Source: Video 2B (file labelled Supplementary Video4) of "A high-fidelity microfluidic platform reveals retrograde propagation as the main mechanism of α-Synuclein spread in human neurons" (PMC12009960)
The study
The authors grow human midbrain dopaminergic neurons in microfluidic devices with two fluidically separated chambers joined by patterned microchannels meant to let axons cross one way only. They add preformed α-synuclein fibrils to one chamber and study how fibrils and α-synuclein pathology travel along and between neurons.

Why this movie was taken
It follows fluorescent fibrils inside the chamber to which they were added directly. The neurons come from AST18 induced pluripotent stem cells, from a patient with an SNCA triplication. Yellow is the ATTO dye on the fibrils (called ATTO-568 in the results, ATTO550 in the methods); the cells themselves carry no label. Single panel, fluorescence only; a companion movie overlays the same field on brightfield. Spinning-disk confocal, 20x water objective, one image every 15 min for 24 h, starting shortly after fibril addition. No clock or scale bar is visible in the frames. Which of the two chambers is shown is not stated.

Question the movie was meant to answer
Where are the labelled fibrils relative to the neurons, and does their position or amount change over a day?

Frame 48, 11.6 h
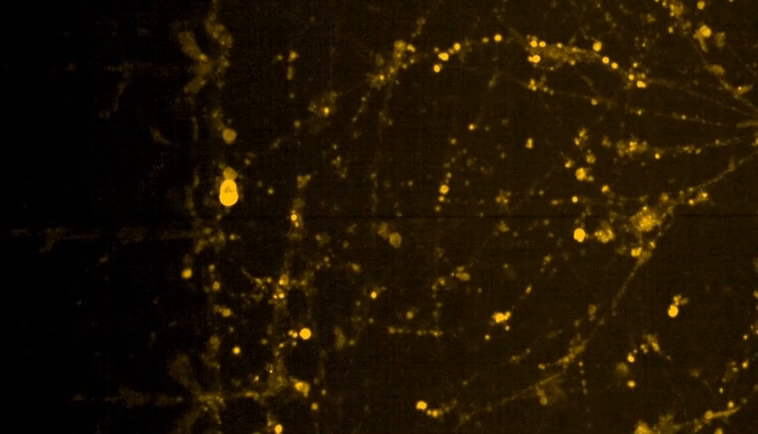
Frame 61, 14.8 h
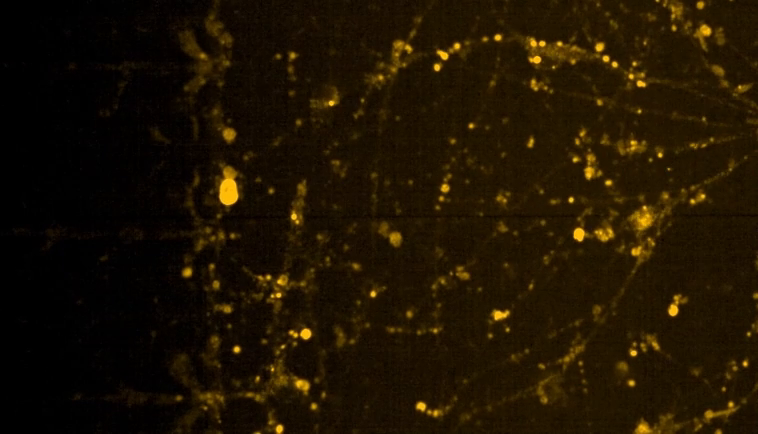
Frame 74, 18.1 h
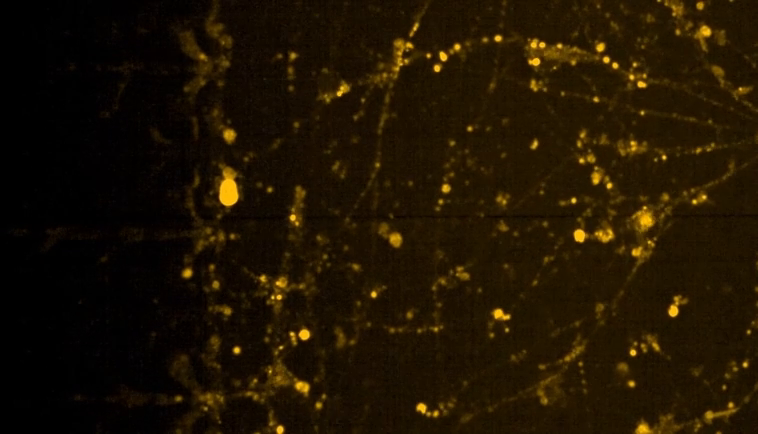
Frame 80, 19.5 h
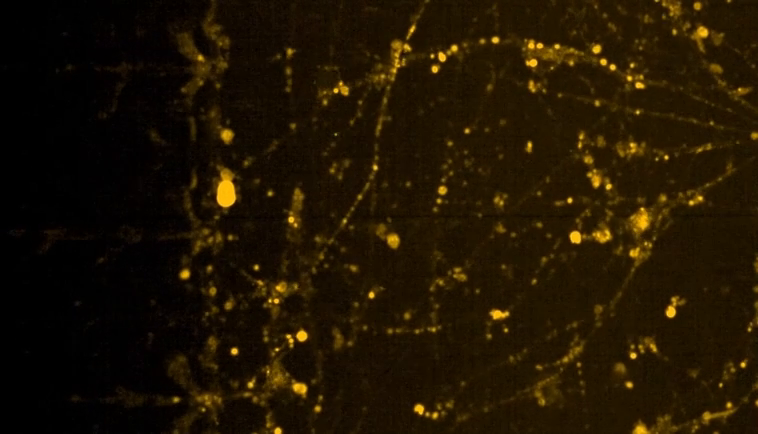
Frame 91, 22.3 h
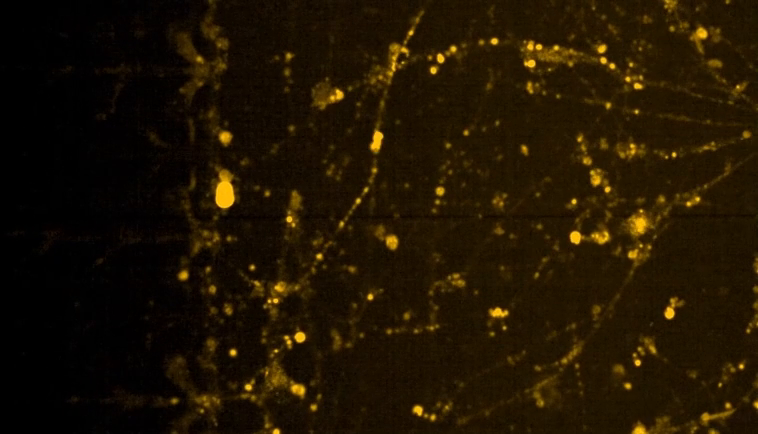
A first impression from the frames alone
A fibril-carrying process extends across the field late in the exposure. Seen: label passes the arch junction, runs beside an older neurite, then appears progressively farther along a new diagonal (17.8, 18.1, 18.3, 19.1, 19.5 h) and stops near the cluster at about 20 h. By the notes, a matching new line appears in the companion brightfield movie. Inference: an axon, probably from outside the field, is growing after most of a day in fibrils and carries them close to its tip. If so, heavy fibril exposure does not soon block outgrowth, and growth itself can move fibrils far more than the near-stationary beads elsewhere. Its fibrils could be inside vesicles or picked up on fresh membrane; the movie cannot say which.

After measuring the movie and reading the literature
Fibril label spreads along a neurite, no outgrowth
In one event in one movie, fibril label spread late in the day along a thin diagonal line, but brightfield shows that the whole line took up its place within one 15-minute step, before most of it was labelled and probably by a sideways slip of a fibre already there, so it does not show an axon growing across the field.

In this single event, in the only fibril field available, the label part of the observation is real. Brightening begins above the arch at about frames 59-64, reaches the older neurite by about 64-71 and crosses the dark diagonal between frames 71 and 78. Its pace is about 20-37 um/h on a scale I derived from Fig. 2, with a noisy fit and a few out-of-order positions. Four of five tracked beads on the path brighten strongly while staying in place; 114 control beads stay flat.

The claim that an axon grows across the field is not supported. In brightfield the line deepens at its final place in 10 of 10 bins around frame 71, in about one 15-minute step, when label has reached only the first part. Against 130 displaced control paths the distal step is never matched; the proximal step is matched 4 times. A tip moving at the pace of the label could not lay down some 45 um in one step. A dark line of similar course lies a few pixels to the side beforehand, in the distal half from frame 1, and three of three fluorescent beads shift with the line while debris stays.

Evidence against my account must be stated. The old line fades in only 5 of 10 bins; elsewhere something dark remains. One brightfield particle drifts gradually. The strips also change abruptly near frames 45 and 18-24, so shifts occur without label. That one neurite moved is therefore an inference, at about 80%.

The simplest reading is a thin neurite, partly bundled with the older one, that slipped sideways, as described for axon zippering (PMC5478281), with fibril label then spreading along it. Cause of the slip and route of the label, inside or on the surface, are untested. The paper's Fig. 2 marks this line for puncta appearing later, and its Discussion attributes successive puncta to transport within the neurite; Supplementary Fig. 11 shows no comparable front. Slow fibril transport is known in bulk (PMC4789229). What is left as new is the pace and the slip, once.

A second fibril-bearing neurite growing along the thin one remains possible, at about 25%: the slip coincides with label arrival, and the distal line is slightly deeper afterwards, but no tip is seen. The movie therefore does not show whether fibril exposure permits outgrowth.

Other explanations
1) Axon growing across the field (first reader). AGAINST: the line takes its place along about 80 px (some 45 um) in about one 15-min step, before most of it is labelled, far quicker than the label front. FOR: old line persists in 5 of 10 bins, so it could be separate objects. About 12%.
2) Second, labelled neurite growing along the thin one and tugging it. FOR: timing; 20-37 um/h is plausible for outgrowth (established knowledge). Line depth distal 27 +/- 8 before, 35 +/- 7 after, a small deepening that would fit, but about 34 just before the jump. AGAINST: no growth cone seen. About 25%.
3) Fast transport at 1.1-1.25 um/s (paper): the front is over 100-fold slower; many fast runs stopping further along cannot be excluded at 15 min.
4) Coating from medium: against, ordered sweep after 17 h in fibrils. About 8%.
5) Focus or display: control beads flat. Under 3%.

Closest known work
PMC12009960 (source, opened): nearest; same line marked in Fig. 2, same reading of successive puncta by transport in a neurite. Left as new: only the front's pace and the sideways slip, in one event. PMC4789229 (opened, passages): fibrillar alpha-synuclein moves in axons both ways, anterograde kinetics assigned to slow component b; bulk, mouse cortical neurons. PMC5478281 (opened, passages): axon shafts zipper and unzipper under tension; mouse olfactory axons, no fibrils. PMC4642265 (title and opening only): extracellular alpha-synuclein hampers axon elongation.

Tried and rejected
Brightfield at the final path only favoured a new line; a strip 20 px to each side showed the old line beside it. The bin-by-bin and control-path tests weakened the "moved line" claim to 5 of 10 bins, so its probability was lowered from 90% to 80%. First front tracker failed on gaps and old beads. Whole-field registration left 2-3 px residuals; local registration used. Overlay colour darkening checked. One automated line-depth comparison in a check locked onto debris and its output was cut off; not used.

